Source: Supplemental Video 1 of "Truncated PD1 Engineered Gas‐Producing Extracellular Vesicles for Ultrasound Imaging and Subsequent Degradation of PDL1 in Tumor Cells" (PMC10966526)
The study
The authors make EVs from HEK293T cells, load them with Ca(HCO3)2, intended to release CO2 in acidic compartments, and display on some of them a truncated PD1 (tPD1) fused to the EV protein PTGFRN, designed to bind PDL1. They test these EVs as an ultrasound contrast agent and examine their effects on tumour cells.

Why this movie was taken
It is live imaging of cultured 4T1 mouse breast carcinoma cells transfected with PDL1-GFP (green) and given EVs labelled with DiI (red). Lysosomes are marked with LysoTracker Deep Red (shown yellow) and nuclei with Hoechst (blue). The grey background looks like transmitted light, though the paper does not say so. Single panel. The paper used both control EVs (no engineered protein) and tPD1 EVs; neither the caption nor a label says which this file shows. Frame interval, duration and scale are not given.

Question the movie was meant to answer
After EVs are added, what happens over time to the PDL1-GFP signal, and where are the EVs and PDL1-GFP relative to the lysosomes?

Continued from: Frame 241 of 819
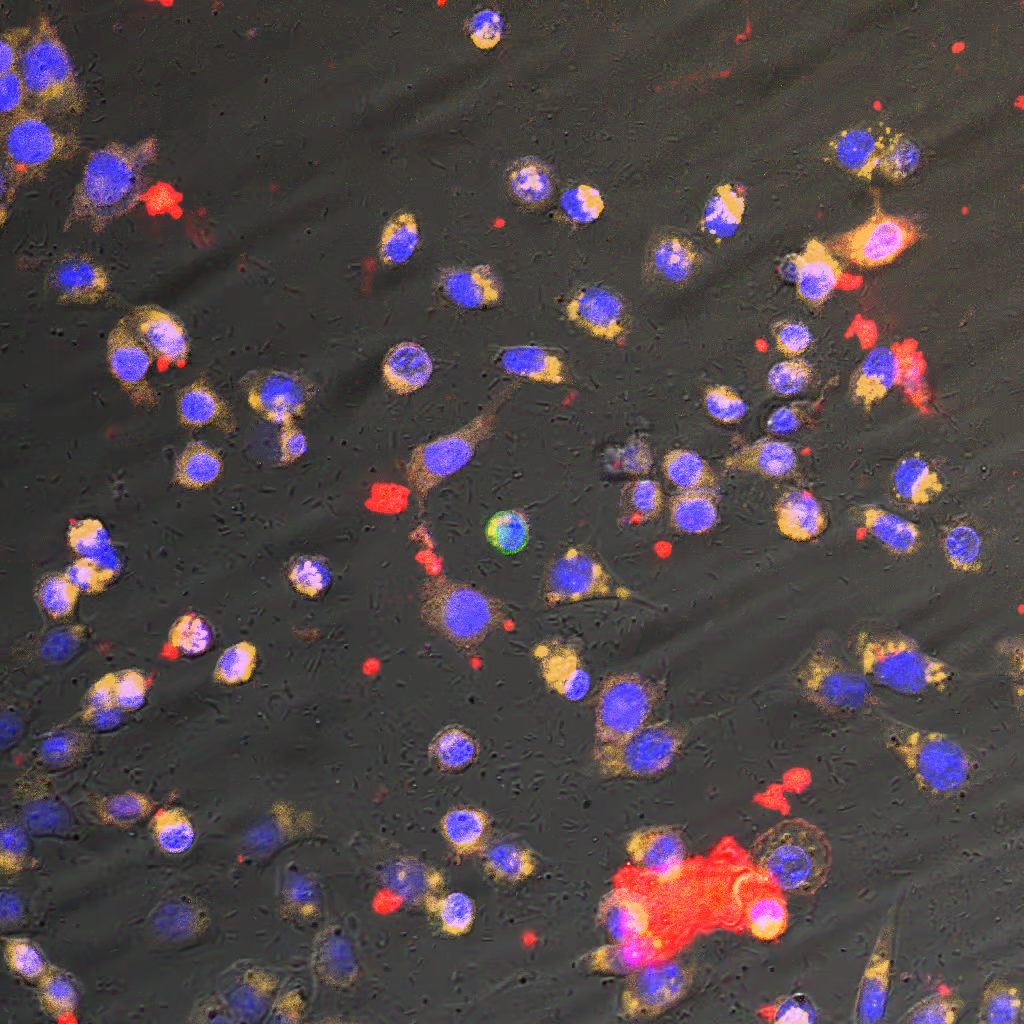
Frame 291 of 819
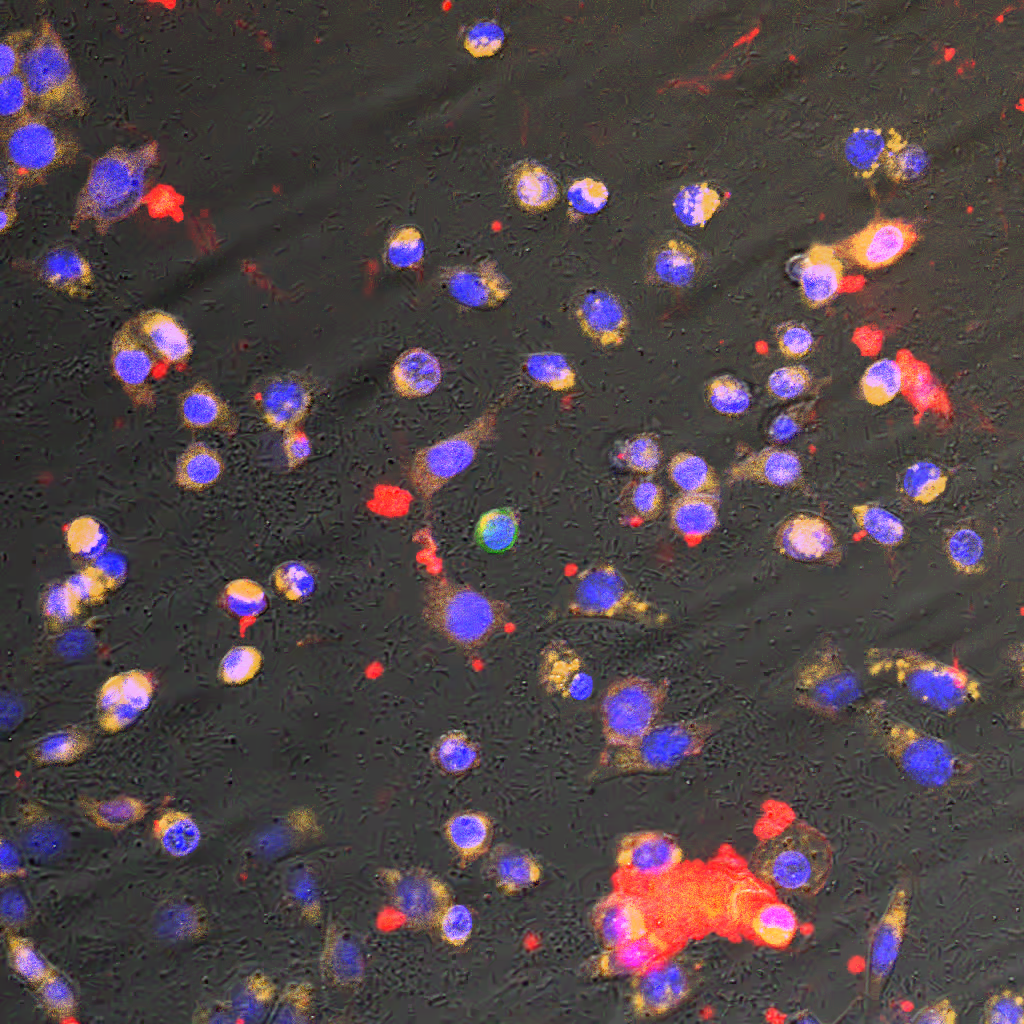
The best uptake candidate now looks less convincing. In the elongated cell on the right, DiI leaves the lysosome-rich side, crosses over the nucleus as a branched patch and reaches the opposite margin, where a thin strand seems to project beyond it. Material sliding on the surface or being dragged as the cell moves fits better than steady delivery to lysosomes, though internal transport remains possible. On the left, a round cell migrates toward a neighbour with a DiI clump still trailing at its edge, showing firm attachment without evident engulfment.

The PDL1-GFP cell remains round and keeps its rim. GFP looks more diffuse over the nucleus and the LysoTracker patch is less distinct, which rotation or focus could explain; no DiI touches it.

The short rods have become a dense carpet between cells, strengthening the case for growing bacteria. If so, acidification, nutrient loss or bacterial products could alter cell shape and lysosomes independently of EVs.

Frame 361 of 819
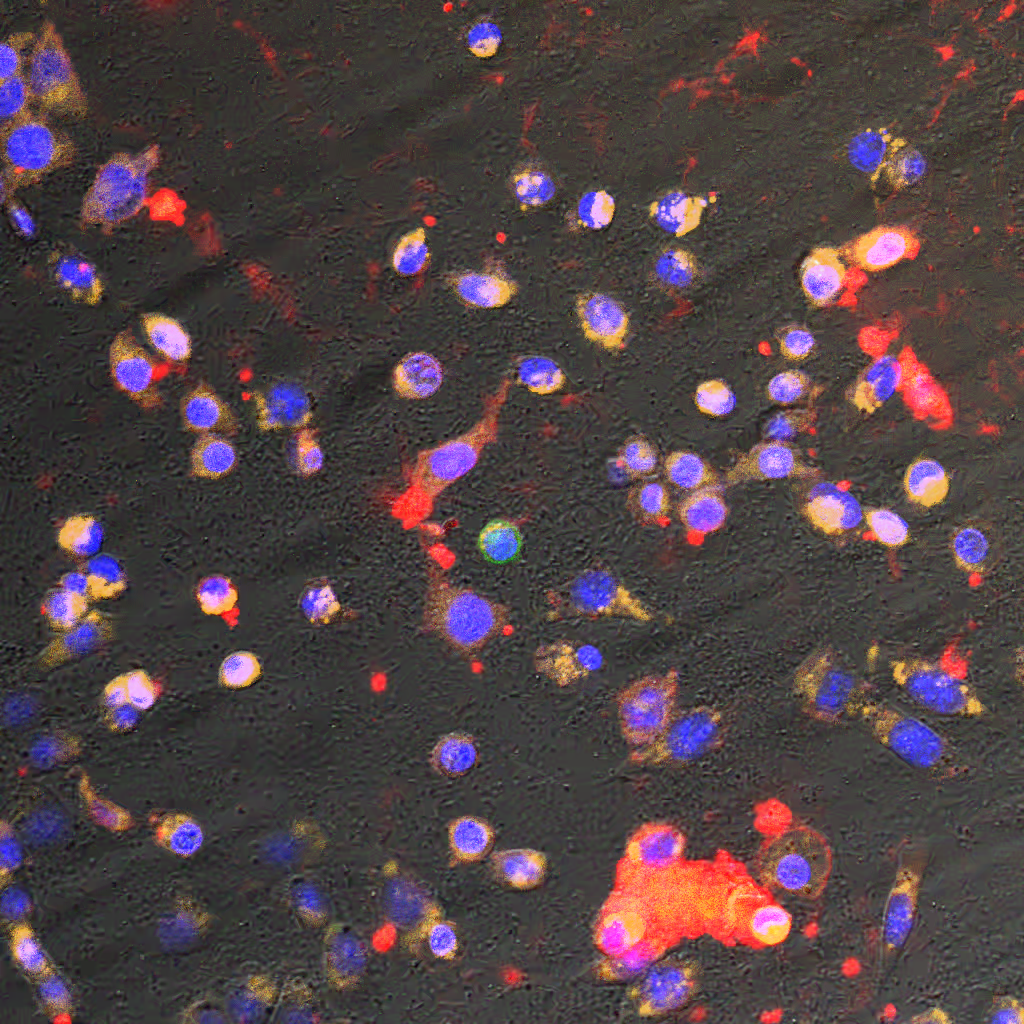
The elongated cell just left of the PDL1-GFP cell is acquiring EV dye. A DiI clump that had lain beside it swung into contact early in the interval and stayed; only near the end did its body, tail and nuclear region gain DiI. DiI diffuses within membranes, so sustained contact could spread dye without whole-EV uptake. Yet the neighbour below touches several clumps and gains none, so contact alone is not enough; a second change, perhaps membrane damage, may be needed.

The earlier uptake candidate on the right weakens further: its DiI is now mainly a clump outside the upper margin, away from most lysosomes, as expected of surface-bound material.

The PDL1-GFP cell now has DiI contact for the first time: the fragment stuck to its edge takes up DiI. Its GFP rim keeps its strength, so this contact has not yet removed PDL1; the smaller LysoTracker cap could reflect rotation.

The rods between cells roughly double while nuclei stay equally sharp, so refocusing does not explain them: bacteria are very probably multiplying here. Branched DiI deposits thicken alongside, perhaps dye caught in bacterial material. Fewer cells now move, which bacterial products or exhausted medium could explain.

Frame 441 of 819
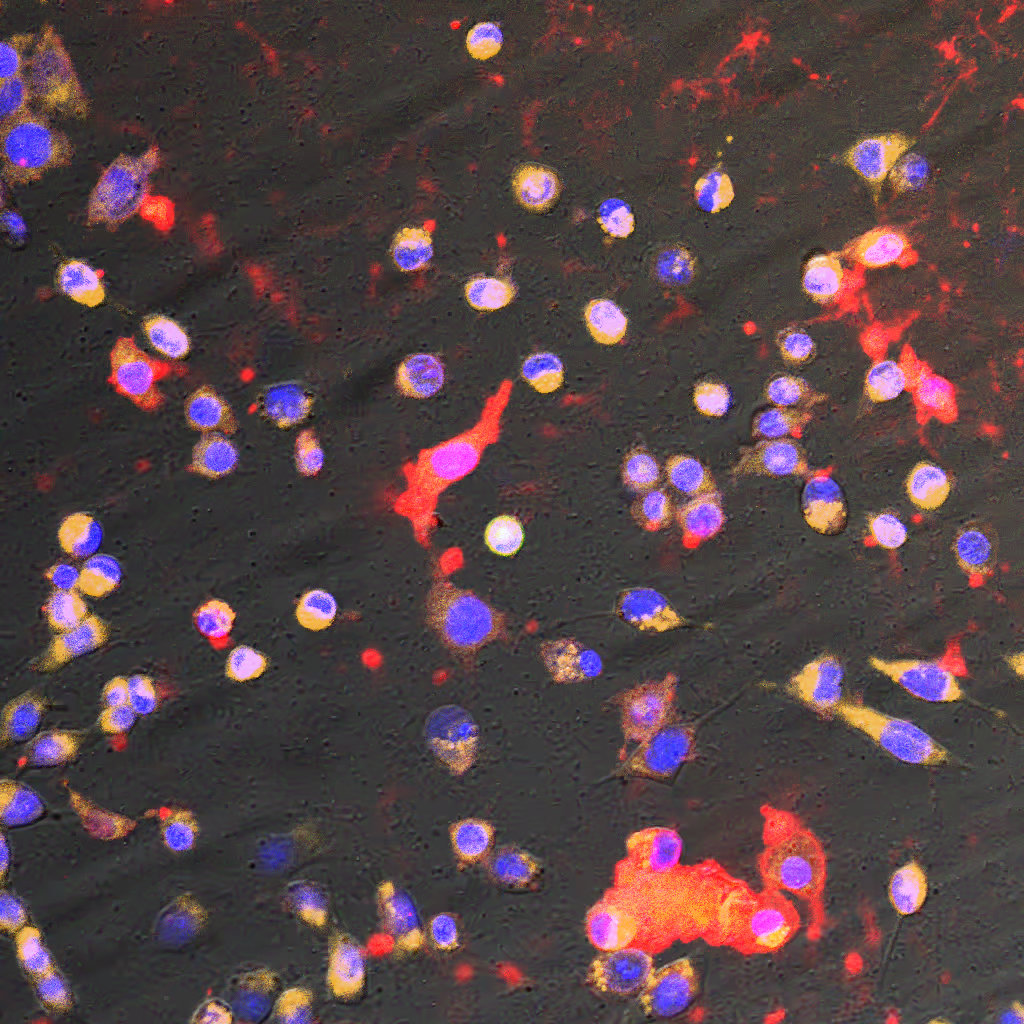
The culture is coming to a halt and the PDL1-GFP cell is probably dying with it. At the start about a fifth of nuclei still moved appreciably between time points; near the end almost none do. In the PDL1-GFP cell, LysoTracker brightens over the nucleus, fades, then abruptly covers the whole nucleus and the cell edge as the cell shrinks. Rotation could explain a shifting patch but not staining of the entire cell, so lysosomes have probably leaked. GFP still marks the rim under the LysoTracker. Only the small DiI-stained fragment touches this cell, and it was there while the rim was stable.

DiI is spreading through whole cells. The elongated cell beside the PDL1-GFP cell gains DiI steadily along its body and tail and over its nucleus, while the neighbour below hardly changes although clumps touch it. Cells touching clumps on the left and beside the largest aggregate also gain DiI. Spread of dye through membranes, probably helped by damage, explains this better than vesicular uptake, which should give discrete spots.

LysoTracker covers more nuclei across the field. The rod carpet thins; bacteria may have left this focal plane or settled, since nuclei remain sharp.

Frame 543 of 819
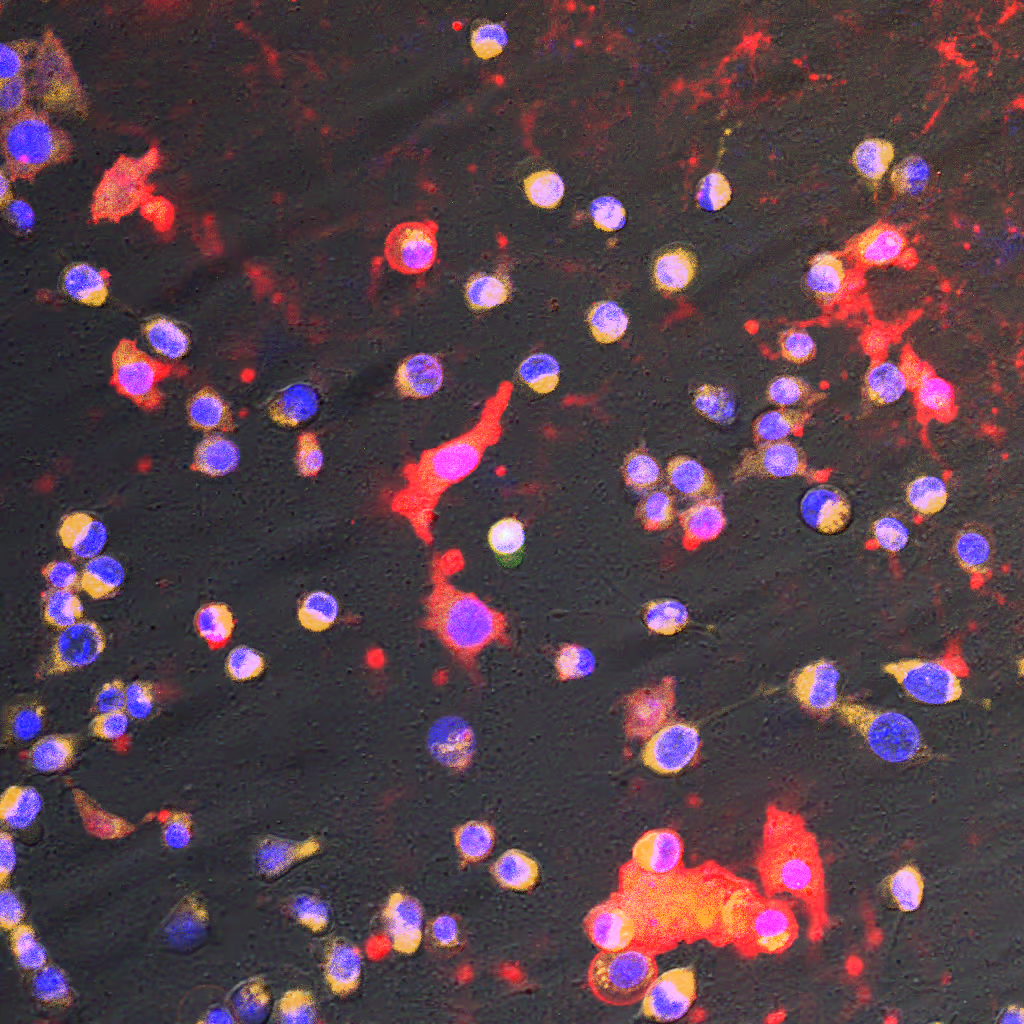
Many of these cells now appear to be dying, and the PDL1-GFP cell is one of them. About a third of the way through the interval, a rounded bulge with little LysoTracker or Hoechst emerges from its lower side, fills with GFP and keeps growing, as expected of a plasma-membrane bleb separating from the cortex. GFP fills it rather than outlining it, so some of this signal is probably soluble and not membrane PDL1. The bleb forms away from the DiI-stained fragment on the cell's upper edge, and nothing shows lysosomal delivery.

Between the large aggregate and the PDL1-GFP cell, several cells shrink or round up quickly; their granular LysoTracker becomes smooth and spreads over their nuclei, and about half the nuclei in the field are now overlaid by it. Lysosomal leakage and dye redistribution in dying cells would explain this, though rounding contributes. Nuclei have almost stopped moving.

DiI suddenly outlines swollen, balloon-like margins on two clump-contacting cells, and the neighbour below the PDL1-GFP cell, touching clumps for a long time without staining, now gains DiI as well. That delay suggests membrane damage opens the way for dye, rather than EV uptake. The cause of death is unclear, though the rods make bacterial injury a leading possibility.

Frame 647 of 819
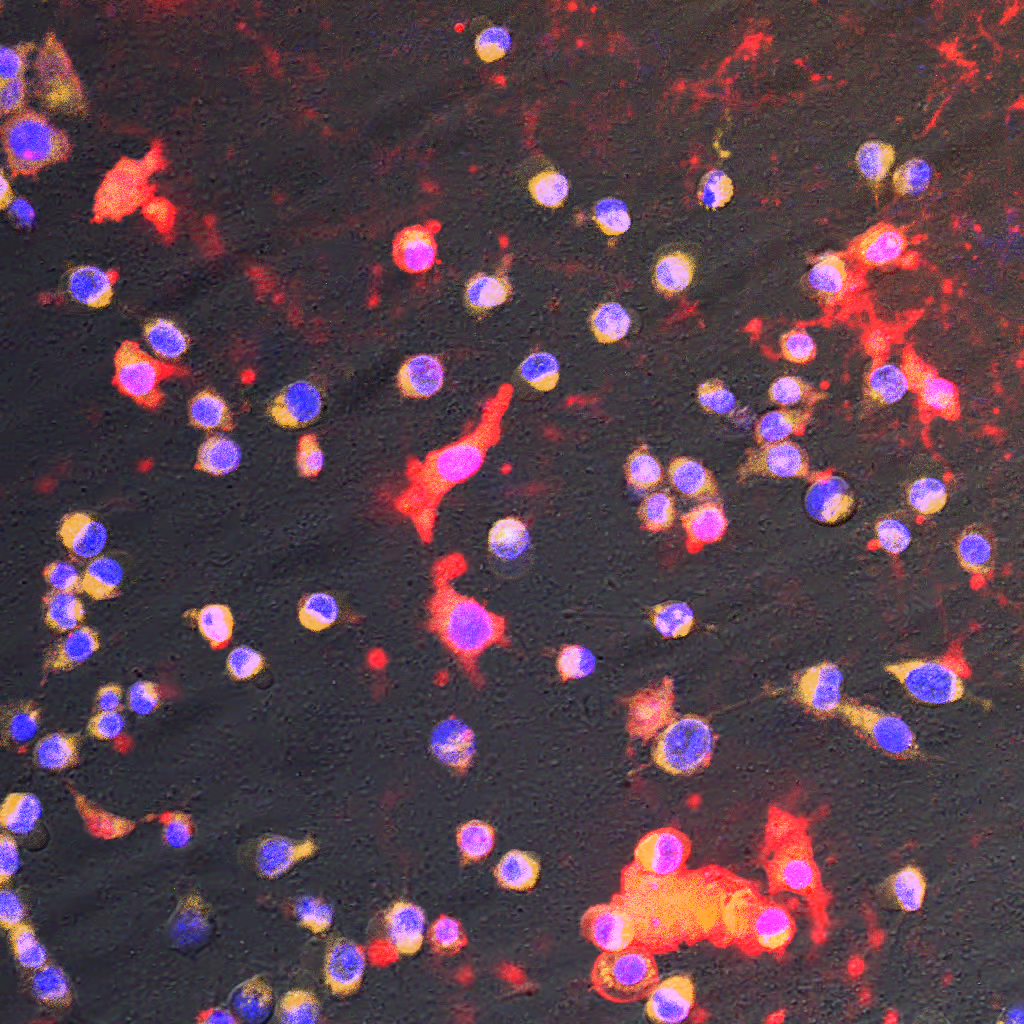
The PDL1-GFP cell loses its GFP by rupturing, not by visibly sending PDL1 to lysosomes. Its bleb swells and its GFP thins a little, then most GFP vanishes between two successive time points while a transparent bleb outline remains, at first with a trace of GFP on it. GFP over the cell body goes in the same step. The nucleus, already swelling, enlarges further at that moment, and LysoTracker over it declines gradually. Bleaching or lysosomal degradation should be slower; sudden permeabilisation with water entry, as in necrosis, fits best. The only DiI touching this cell is the stained fragment on its upper edge, which had been there long before without GFP loss.

The bleb was filled rather than rimmed, and its GFP left while the outline stayed, so much of this GFP was probably soluble, perhaps cleaved or free. That also leaves open how much of the earlier thin rim was surface PDL1.

Most neighbours barely move, and most nuclei keep their size. One DiI-ringed balloon cell below the largest aggregate contracts and its nucleus shrinks by about a quarter, consistent with spreading death whose cause remains unclear.

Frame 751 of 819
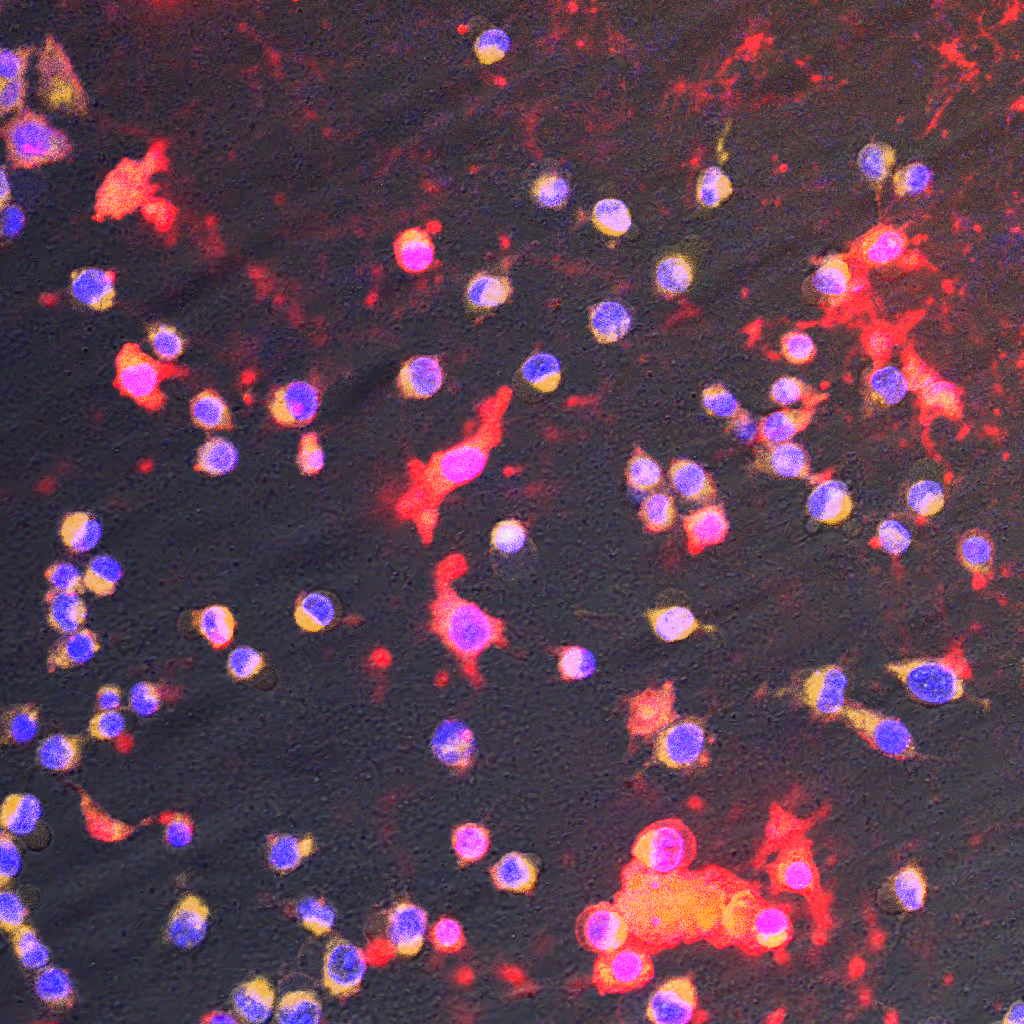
Death is finishing among the cells that still looked intact, now one cell at a time. A cell to the lower right of the PDL1-GFP cell quickly loses its granular lysosomes and fine processes, LysoTracker spreads over its nucleus within a few time points, and a transparent bleb appears beside it soon afterwards. The DiI-ringed balloon cell below the largest aggregate follows a slower course: its body tightens, DiI climbs steadily over its nucleus and some LysoTracker granules are still visible at the end. Membrane failure explains both, with lysosomal leakage clear only in the first; the cause is still unknown. Cells without obvious DiI die too, so bulk dye contact is not required, though unresolved EVs cannot be excluded.

The PDL1-GFP cell's GFP does not return and its empty bleb outline persists, supporting rupture. Its nucleus stays swollen after the rupture, then shrinks by about a third near the end of the interval, as expected of late nuclear condensation in a dead cell. It still holds LysoTracker, so in dead cells that stain probably reflects bound dye rather than acidic lysosomes. DiI overlapping it here is therefore poor evidence of EV delivery.

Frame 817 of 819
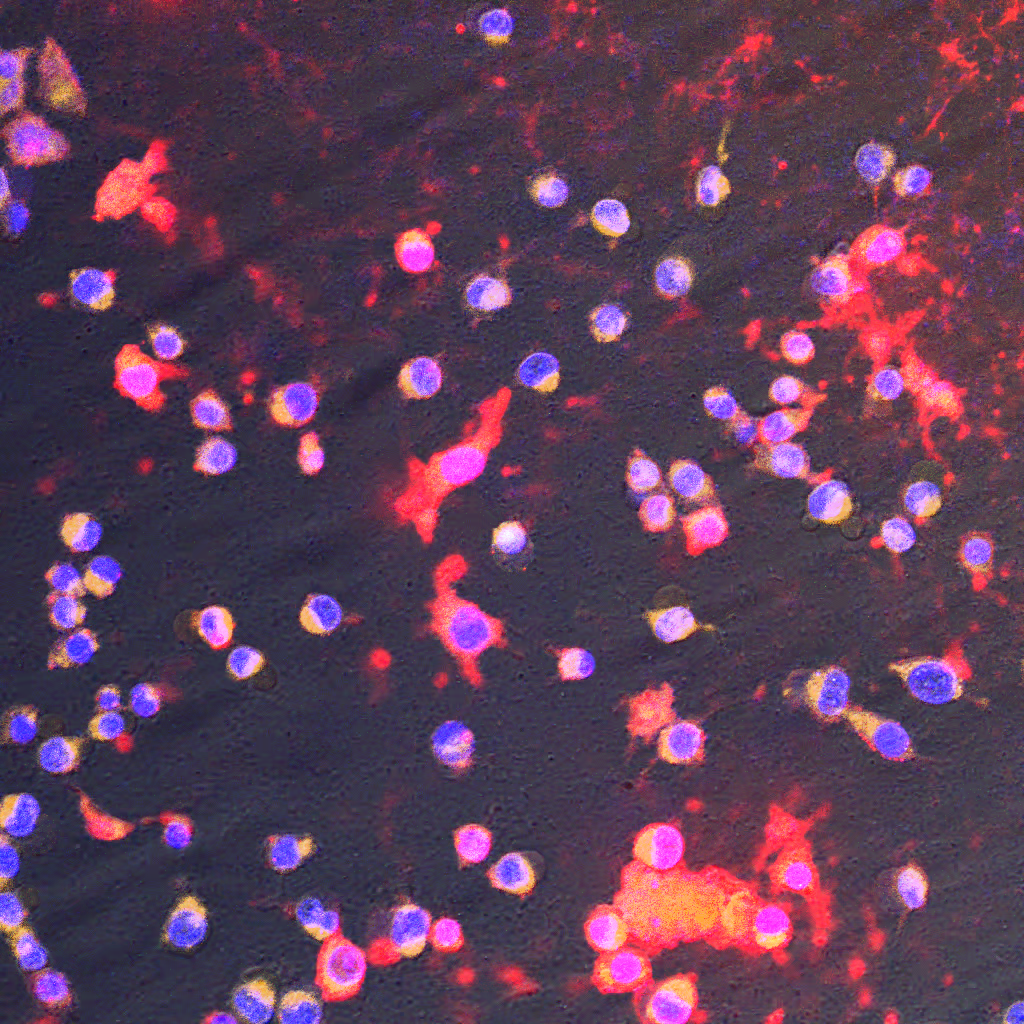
Most of the culture is now static, consistent with widespread death, while DiI keeps entering membranes at clump contacts. At the bottom of the field, a cell already touching a clump and carrying a pale bleb barely shows the dye at first. DiI then outlines the bleb on the far side from the clump and soon surrounds the body and overlies the nucleus. Such sudden whole-cell staining after blebbing fits lipid dye spreading through a damaged cell's membranes better than endocytosed EVs, which should appear as discrete spots. Another cell against the largest aggregate also gains DiI. The DiI-ringed balloon cell above the aggregate contracts early, its wide halo closing around the nucleus, consistent with a failing swollen membrane.

The PDL1-GFP cell shows no recovery of GFP, and its empty bleb persists, now with a few DiI specks on it, so the loss looks permanent. Across the movie, GFP was lost abruptly in one dying cell, and the DiI-stained fragment at its edge had been there long before without any GFP loss. That leaves EV-driven delivery of PDL1 to lysosomes undemonstrated here, though EVs too small to resolve could still have acted.

